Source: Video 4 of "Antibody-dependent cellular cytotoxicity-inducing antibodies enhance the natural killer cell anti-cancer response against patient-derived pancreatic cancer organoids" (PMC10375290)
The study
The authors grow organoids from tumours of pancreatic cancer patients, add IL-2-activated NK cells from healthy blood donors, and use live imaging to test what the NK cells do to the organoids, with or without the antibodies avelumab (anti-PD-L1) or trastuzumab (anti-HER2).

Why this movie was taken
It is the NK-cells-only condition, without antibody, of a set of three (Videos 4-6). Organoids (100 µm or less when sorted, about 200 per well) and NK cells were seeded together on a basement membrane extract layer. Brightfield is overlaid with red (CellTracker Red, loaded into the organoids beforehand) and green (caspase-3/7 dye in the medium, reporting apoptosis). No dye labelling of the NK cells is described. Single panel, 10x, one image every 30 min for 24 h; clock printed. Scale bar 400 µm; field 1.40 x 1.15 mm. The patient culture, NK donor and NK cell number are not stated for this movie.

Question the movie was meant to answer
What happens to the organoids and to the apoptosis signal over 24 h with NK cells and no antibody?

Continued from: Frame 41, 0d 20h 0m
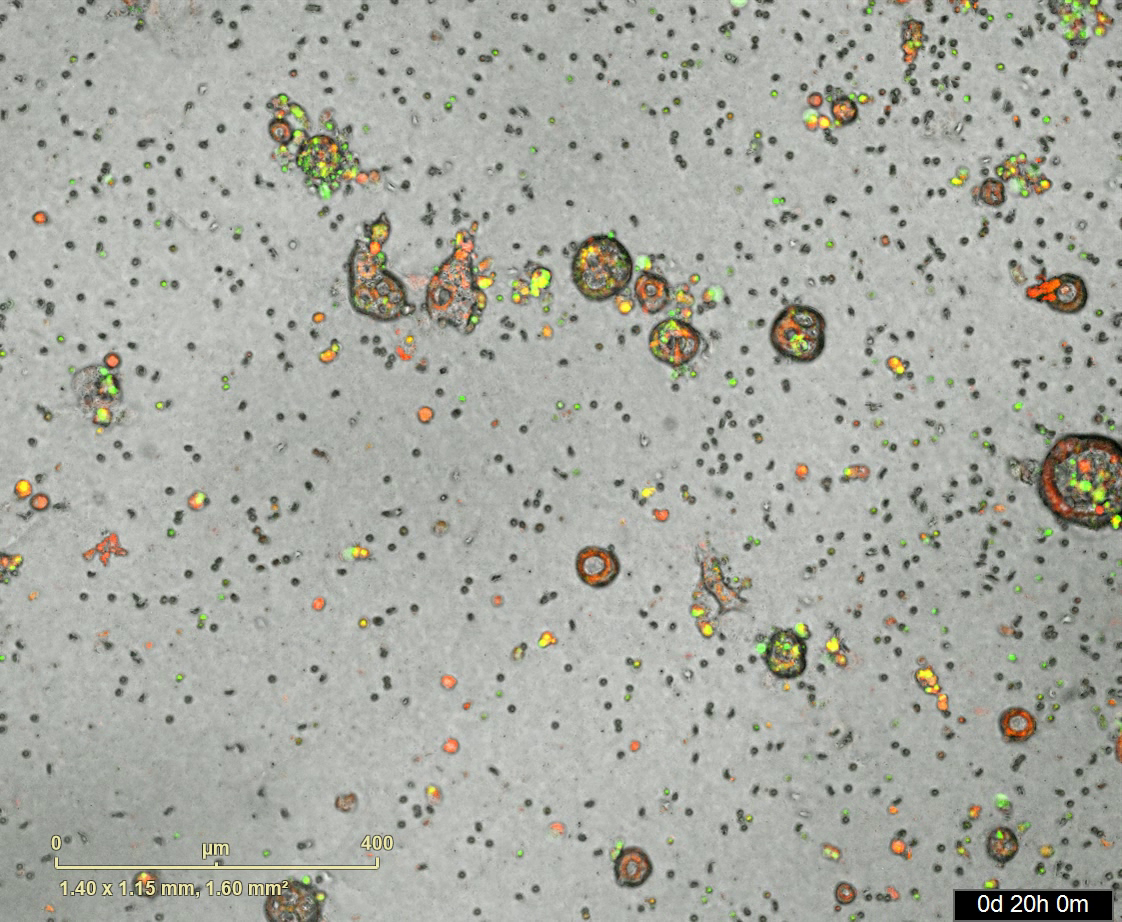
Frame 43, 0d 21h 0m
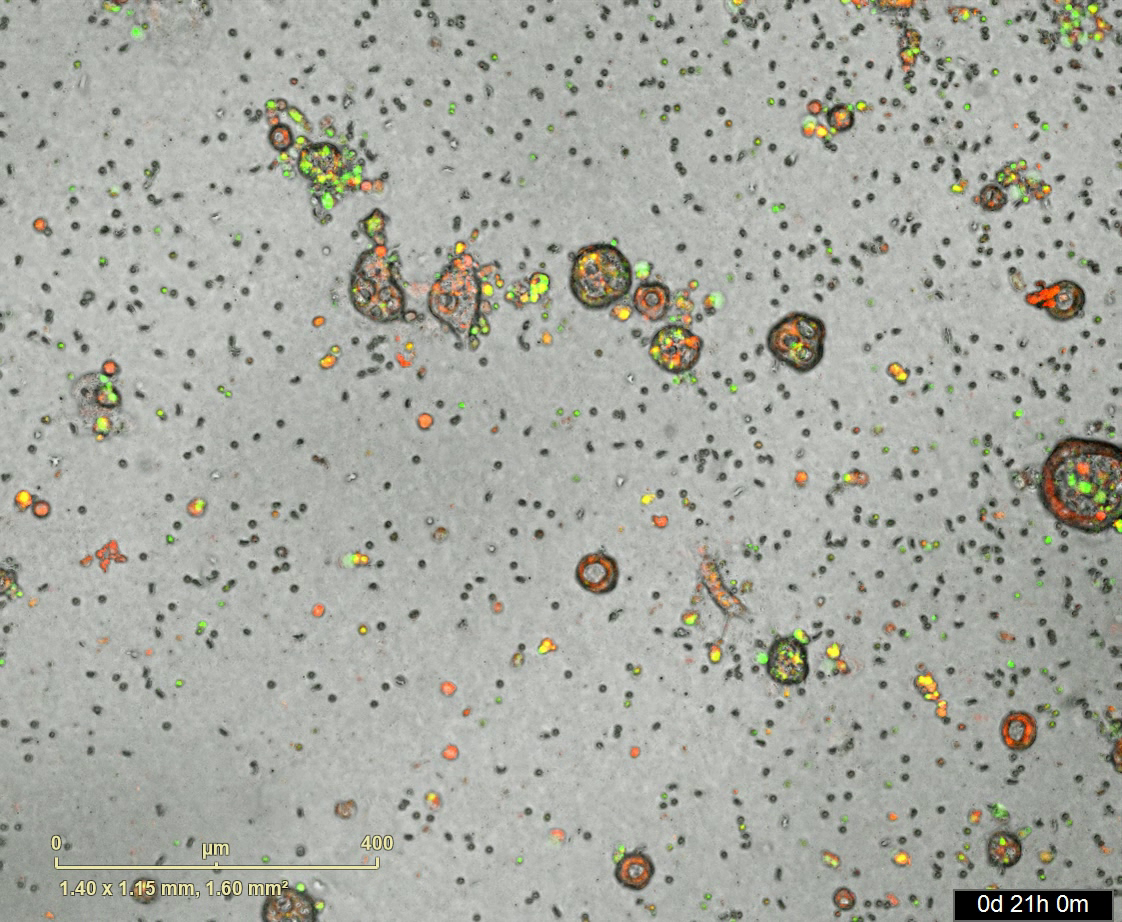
The surviving epithelium is still contracting and reshaping, and new apoptosis is concentrated in tissue already failing. The budded organoid lost its round outline, and its caspase-positive area grew by about 40% in the hour, mostly along one side. Elsewhere the signal barely rose. The drawn-together pair's comma has shortened into a rounded, chambered body, leaving its partly caspase-positive tip as a knot of cells on a narrow neck. Cortical tension in cells that still adhere to one another probably gathered the main mass while injured cells were left behind. Its pale neighbour broadened and gained a smooth, curved edge on one side, which supports living, adherent cells there, but three or four small caspase-positive bodies now cluster against that edge.

The collapsed cyst's remnant drew in its side arms by 21h 0m and became a slim spindle that still carries CellTracker, joined by a thin strand to a caspase-positive body. Such repeated reshaping favours some contractile survivors over passive debris.

The isolated organoid beyond the chain changed from round to bluntly three-lobed while its internal caspase signal declined, perhaps through uneven wall tension or shifting fluid between its chambers. The isolated smooth cyst and the largest organoid still hold loaded walls.

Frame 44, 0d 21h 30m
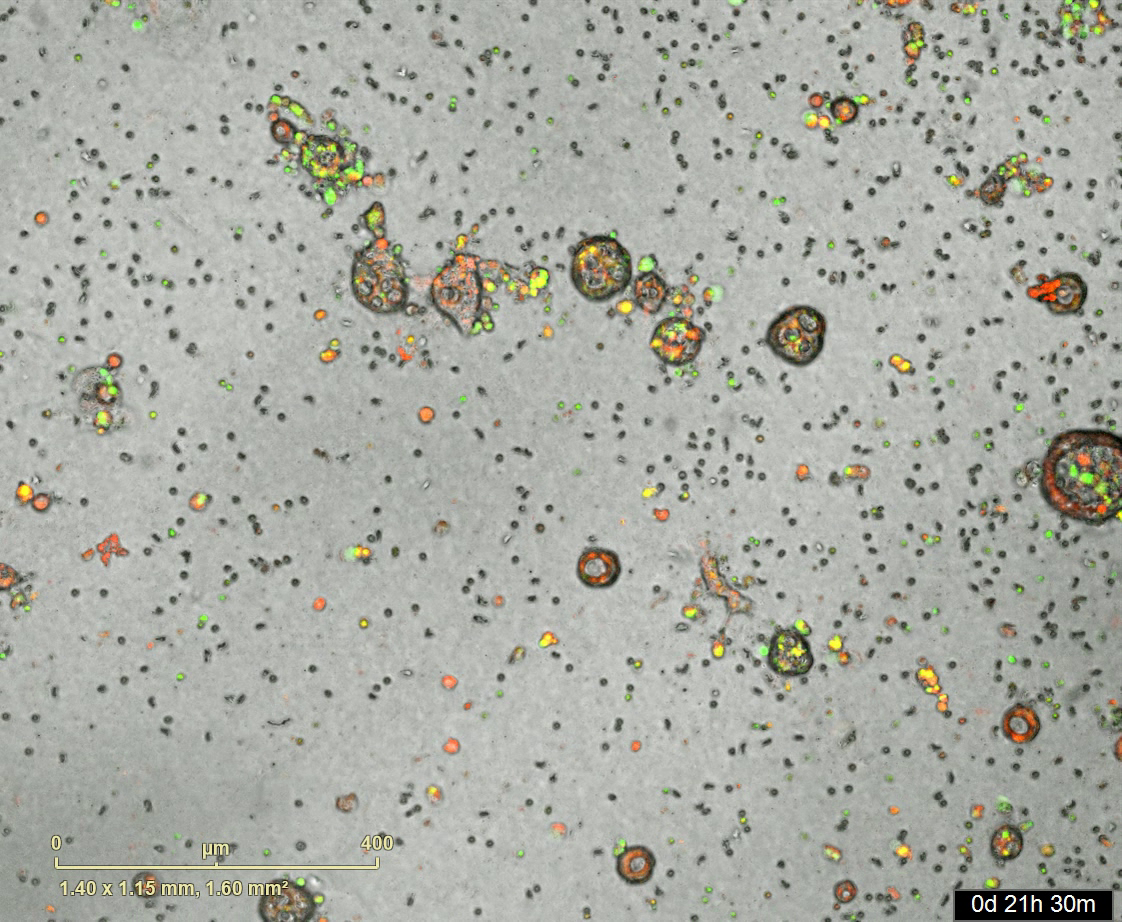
Small epithelial remnants are losing their rounded form again, while thicker-walled organoids stay coherent. The chain's small middle member went from a neat CellTracker-loaded ring to an irregular knot within 30 min, and the small ring beside a string of caspase-positive bodies, near the field's edge, became elongated and ragged. Neither gained a strong caspase signal, so loosening junctions or uneven contraction probably came first, although rolling could also hide a lumen. If that ring is the remnant I suggested was resealing at 20h 0m, the resealing has not lasted.

The collapsed cyst's spindle bent and spread a broader foot at one end, keeping some CellTracker, which again suggests adherent survivors, though dragged debris is not excluded. The isolated organoid beyond the chain lost its lobes and became a smooth, rounded triangle with distinct chambers, so its lobing was reversible reshaping rather than breakdown. The largest organoid's wall still encloses caspase-positive luminal cells, and NK cells remain dispersed.

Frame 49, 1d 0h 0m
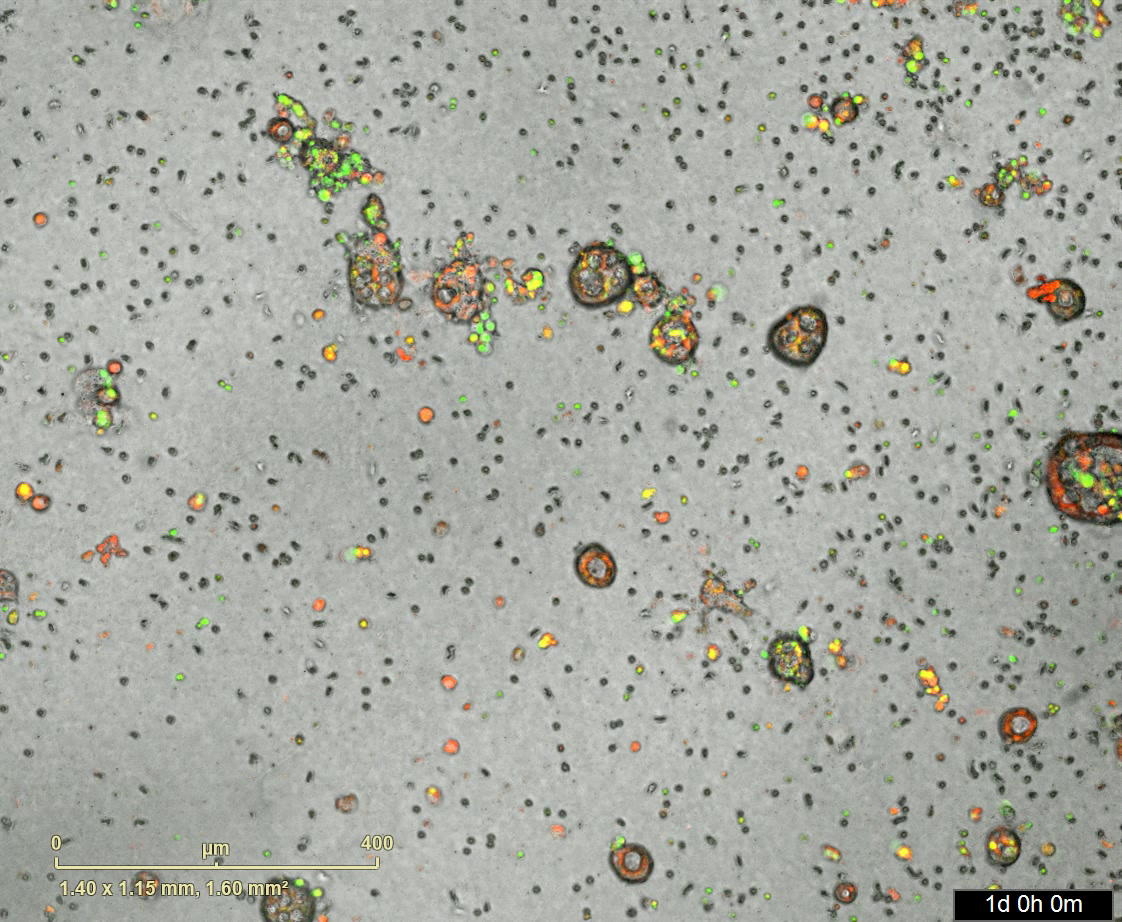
After 24 h, apoptosis is still eroding already weakened organoids, but the total signal has nearly levelled, rising about 5% since 21h 30m. On the pale neighbour of the drawn-together pair, the few caspase-positive bodies at the margin have grown into a cluster of about eight or nine as its main mass became rounder and rough-edged. Dying cells are probably being shed there, or NK cells are dying beside it. The pair lost its smooth edge and looks paler, so the rounding at 20h to 21h was not stable recovery. The budded organoid stays heavily caspase-positive, and the collapsed cyst's spindle shortened into a small, pale fan.

The chain's lower member keeps its outline around many foci. In the three-cornered organoid beyond the chain, internal caspase signal almost vanished by 22h 30m although its wall persists, so dying contents were cleared, lost or moved out of focus. The isolated smooth cyst and the largest organoid also keep their walls.

About 60% of NK cells now shift more than 5 µm in 30 min, yet they remain no denser beside organoids. Damage without antibody is real but patchy. In the study's NK-free movie, organoids also fray, but the caspase-positive share of labelled area reaches only about 8%, against 37% here; cultures may differ.

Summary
Pancreatic tumour epithelium shares a matrix surface with unlabelled, almost certainly NK, cells, which would kill by contact, through perforin and granzymes or death receptors. At 0h most organoids have CellTracker-loaded walls, caspase-3/7 signal is mostly in scattered small cells and debris, and about 70% of NK cells stay within 5 µm over 30 min. New apoptosis appears in tumour cells by about 1h–1h 30m. By 5h several small cysts and organoids have caved in or fragmented, some before their cells became caspase-positive. From 6h to 10h 30m, foci multiply at organoid margins, in shed cells and inside standing walls.

From 12h to 24h the fates separate. The budded organoid shrinks to a caspase-positive core, and the chain's lower member fills with foci inside an intact outline. The drawn-together pair, its neighbour and the collapsed cyst's remnant repeatedly spread and contract, probably because surviving cells still adhere and pull. The isolated smooth cyst, the three-cornered organoid and the largest organoid keep their walls. NK cells grow more elongated and mobile, with about 60% shifting over 5 µm per 30 min by 24h, but never converge en masse.

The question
With NK cells and no antibody, the caspase-positive area rises about eleven-fold over 24 h, steadily until about 20h and then more slowly, in and beside many organoids; several shrink, fray or break up, but others survive. The 0h, 5h and 10h 30m frames show onset and spread; 18h and 24h show continued erosion beside intact walls. The movie answers clearly what happens in this field, but not alone whether NK cells cause it. The study's NK-free movie helps: there the caspase-positive share of labelled area goes from about 2% to 8%, against about 5% to 37% here, so most of the apoptosis probably depends on NK cells. It is a separate well, perhaps another culture, and organoids in it also fray and change shape, so reshaping is not a sign of NK attack. Lethal contacts are not resolved. Scattered caspase-positive cells without CellTracker increase little, so dying NK cells probably add only part of the rise. This movie cannot show what antibody would add, and one field cannot give a killing rate.

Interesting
1. The largest organoid accumulates caspase-positive luminal cells behind a loaded wall, from about 7h, levelling off after about 13h–15h. Shed cells may be dying from lost attachment, independently of NK cells, or NK cells may have entered. I am confident of the signal, though focus affects its amount, but unsure of the cause. Confocal imaging with labelled NK cells and an NK-free control of the same culture would separate these.

2. Some epithelia lose their shape before strong caspase signal: the cyst at the end of the chain by 3h, the thin-walled cyst whose lumen shrank from 3h 30m, and the cyst that became the pale core, whose flattened cells turned caspase-positive only from about 12h–15h. Contraction, extrusion followed by death, perforin leakage or weakened junctions could explain this; I am fairly sure of the order. A membrane-integrity dye, an E-cadherin reporter and perforin or myosin inhibition would test it.

3. NK cells become mobile only gradually, and apoptosis is spread over the day. In another study primary NK cells polarised after 6–10 h and killed partly through Fas ligand, slowly and over repeated brief contacts, while granules killed quickly (PMC5216932). Both could act here; I am confident of the motility change and unsure of the link. Tracked, labelled NK cells with Fas or granule blockade would test it. Several lone tumour cells stay loaded and without obvious caspase signal at 24h, perhaps resistant or never engaged.

